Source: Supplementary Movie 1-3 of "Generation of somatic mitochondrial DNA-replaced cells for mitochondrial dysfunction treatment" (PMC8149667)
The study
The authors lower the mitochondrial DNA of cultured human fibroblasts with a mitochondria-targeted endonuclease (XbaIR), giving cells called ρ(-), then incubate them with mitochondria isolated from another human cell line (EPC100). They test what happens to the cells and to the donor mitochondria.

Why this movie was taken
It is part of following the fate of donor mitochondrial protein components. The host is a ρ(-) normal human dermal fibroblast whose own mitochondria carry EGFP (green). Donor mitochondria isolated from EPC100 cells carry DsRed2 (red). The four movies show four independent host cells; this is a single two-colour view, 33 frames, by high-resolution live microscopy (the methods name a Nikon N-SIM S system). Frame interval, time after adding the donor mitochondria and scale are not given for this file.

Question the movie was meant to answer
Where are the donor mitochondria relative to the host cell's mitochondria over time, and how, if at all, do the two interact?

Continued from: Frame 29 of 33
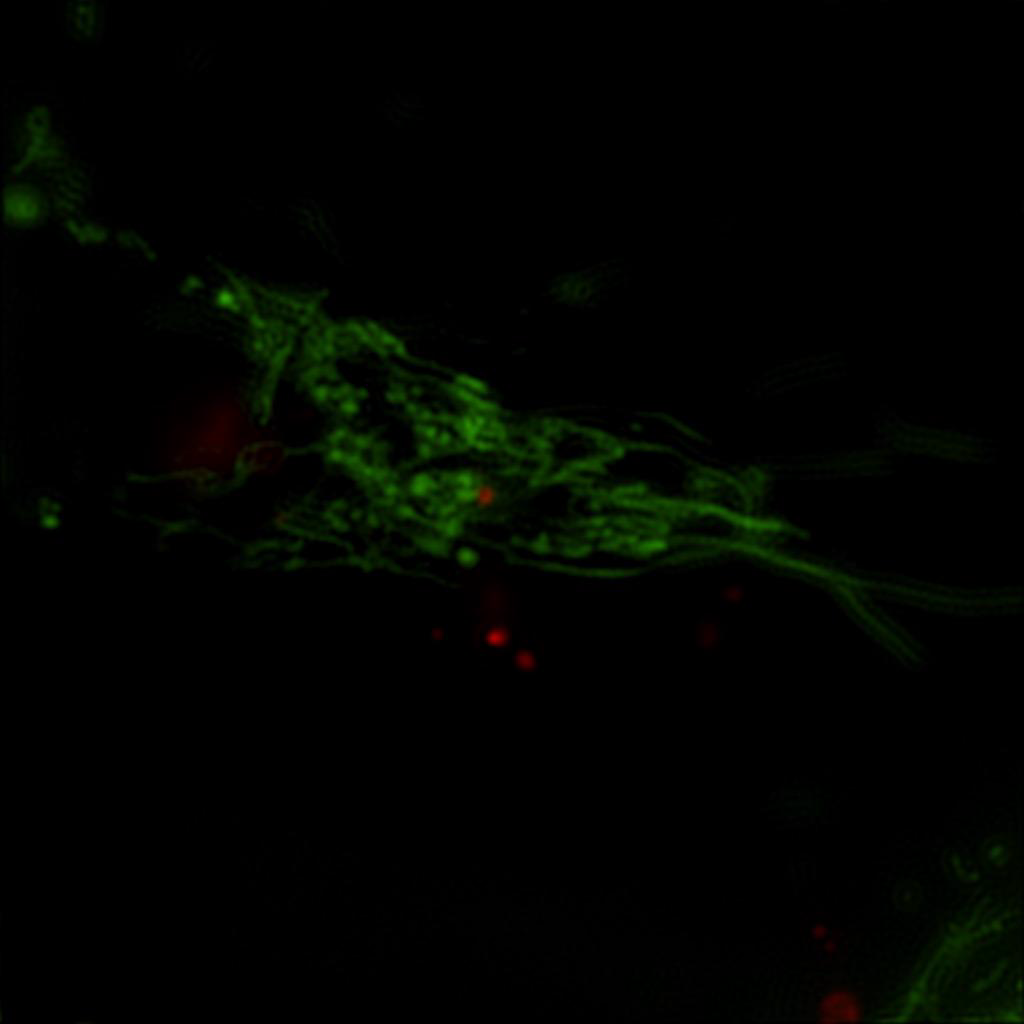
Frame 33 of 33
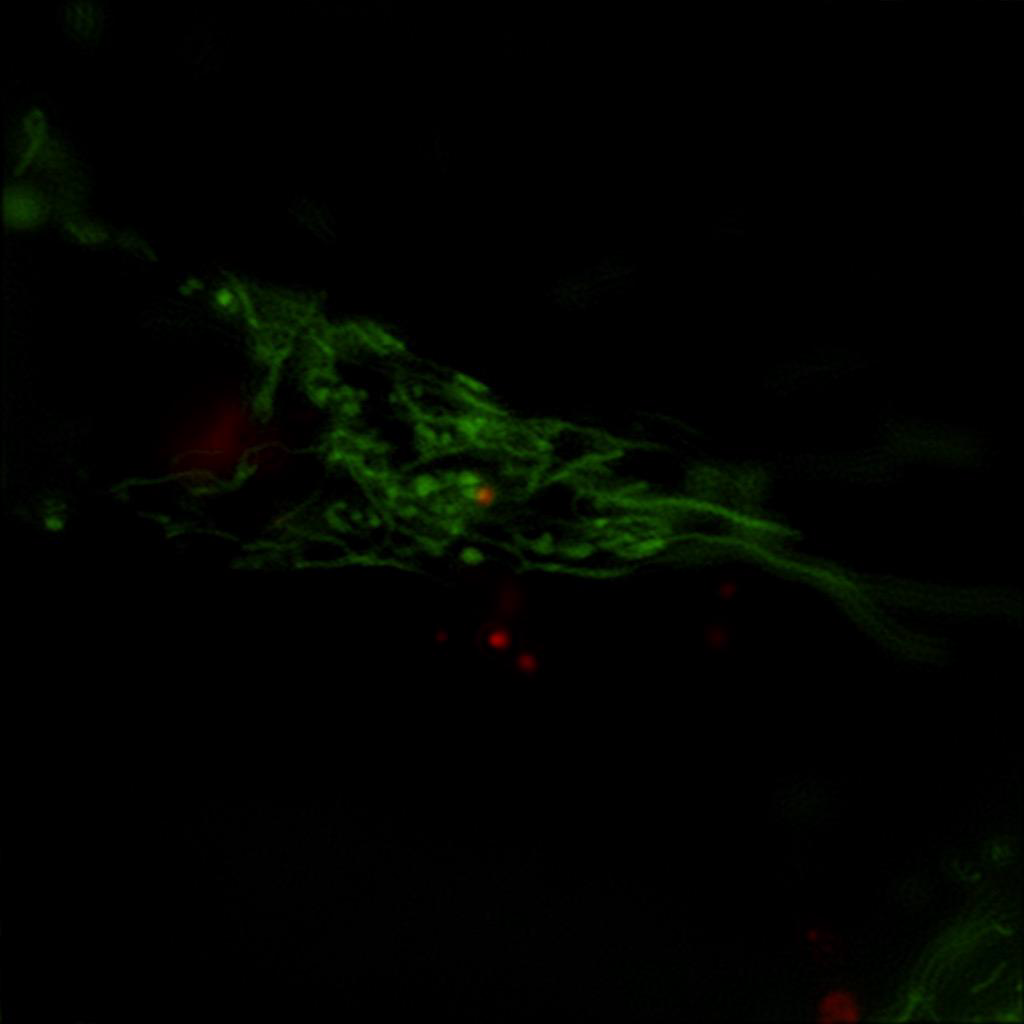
The host's network keeps its connected, tubular organisation to the end, and most of the apparent change comes from a changing focal depth. Curved tubules above the central donor and along the lower edge sharpen, while the thin outer tubule, its small EGFP body and the mitochondria in the process fade together.

The donor in the central mass holds its place, and over the last three frames the neighbouring EGFP body extends across roughly half of it. Fusion could begin with such an overlap, but a host mitochondrion lying above or below, now entering focus, would look the same. The donor stays round, and no DsRed2 spreads into the EGFP body, so transfer is not shown.

The donor below the host tip, again covered by thin EGFP strands, becomes weaker and draws out along one of them. Mixing is possible, but a blurred donor behind a sharp strand would give the same coincidence. By the host tip, the EGFP forms an open strand while the donor is only an empty-looking DsRed2 halo, weakening the case for wrapping. The donor that had travelled remains beside the process. The movie ends with lasting proximity, and with fusion, uptake and degradation all unresolved.

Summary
A fibroblast keeps its mitochondrial network working by moving mitochondria along the cytoskeleton and by fusion and fission. Donor mitochondria can join that cycle only if they reach the cytosol with usable outer membranes. In this movie the ρ(-) host kept a branched EGFP network throughout, so mtDNA reduction had not abolished it.

In frames 1–9 tubules bent, an apparent loop at the base of the process opened, and a branch shed a small round body. In frames 9–17 a mitochondrion slid off its neighbour, while a tubule tip in the process curled and straightened again. By frame 21 a second tubule had lost a contact and recoiled, and in frames 21–25 a short bridge parted at both ends and rounded into a fragment.

Focal depth changes throughout, not just late: the donor by the host tip is sharpest in frame 1, thin peripheral tubules around frames 13–17, and the central donor at about frame 31. The paper's three companion recordings that I compared sweep focus in a similar way, so the movie may step through depth while time passes. Appearance and fading therefore cannot be read as arrival or loss. No frame interval is given, so rates are unknown.

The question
The movie answers this partly. Most donors lie apart from the network, one lies just beyond a host tubule tip, one lies against a rounded EGFP body in the central mass (resolved from about frame 21), and two overlap host tubules for a time. Those two are the most informative. The donor below the host tip shares its place with EGFP in frames 1–12, then is left bare and intact in frames 14–23. The donor on the network's lower edge separates from a tubule in frames 13–15. Neither leaves detectable DsRed2 on the tubule, which favours contact or overlap over fusion in those encounters.

The EGFP strand by the tip donor sharpens as that donor blurs, so wrapping is unproven. Late overlaps (the central donor in frames 31–33, and the donor below the tip in frames 29–33) could be mixing or depth. Lasting proximity is clear; fusion, uptake and degradation are unresolved.

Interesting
First, one donor is mobile. It runs along the lower edge of the network and then beside the process in frames 11–20, about seven donor widths, and stops, whereas the other donors shift by little more than one width. Endosomal transport on microtubules or drift outside the cell would both fit. I am confident of the movement, less that one spot crosses the large step at frames 16–17, and not of the cause. Faster imaging with a plasma-membrane marker and nocodazole would test it.

Second, rounded EGFP bodies coexist with long tubules, most clearly in frames 9–17. They could be locally depolarised or mtDNA-poor mitochondria, or mitochondria inside lysosomes. I am confident they exist but not what they are. Membrane-potential dye, mtDNA and LAMP1 staining, with untreated fibroblasts as controls, would distinguish these.

Third, the host makes two kinds of separation: a forked tubule shifts length between its arms before parting (frames 9–17), suggesting a sliding contact, while a bridge between tubules breaks at both ends (frames 21–24), suggesting fission. Confidence is moderate. Photoactivating matrix GFP in one arm would show whether the matrix is shared, and imaging DRP1 would show where fission occurs.

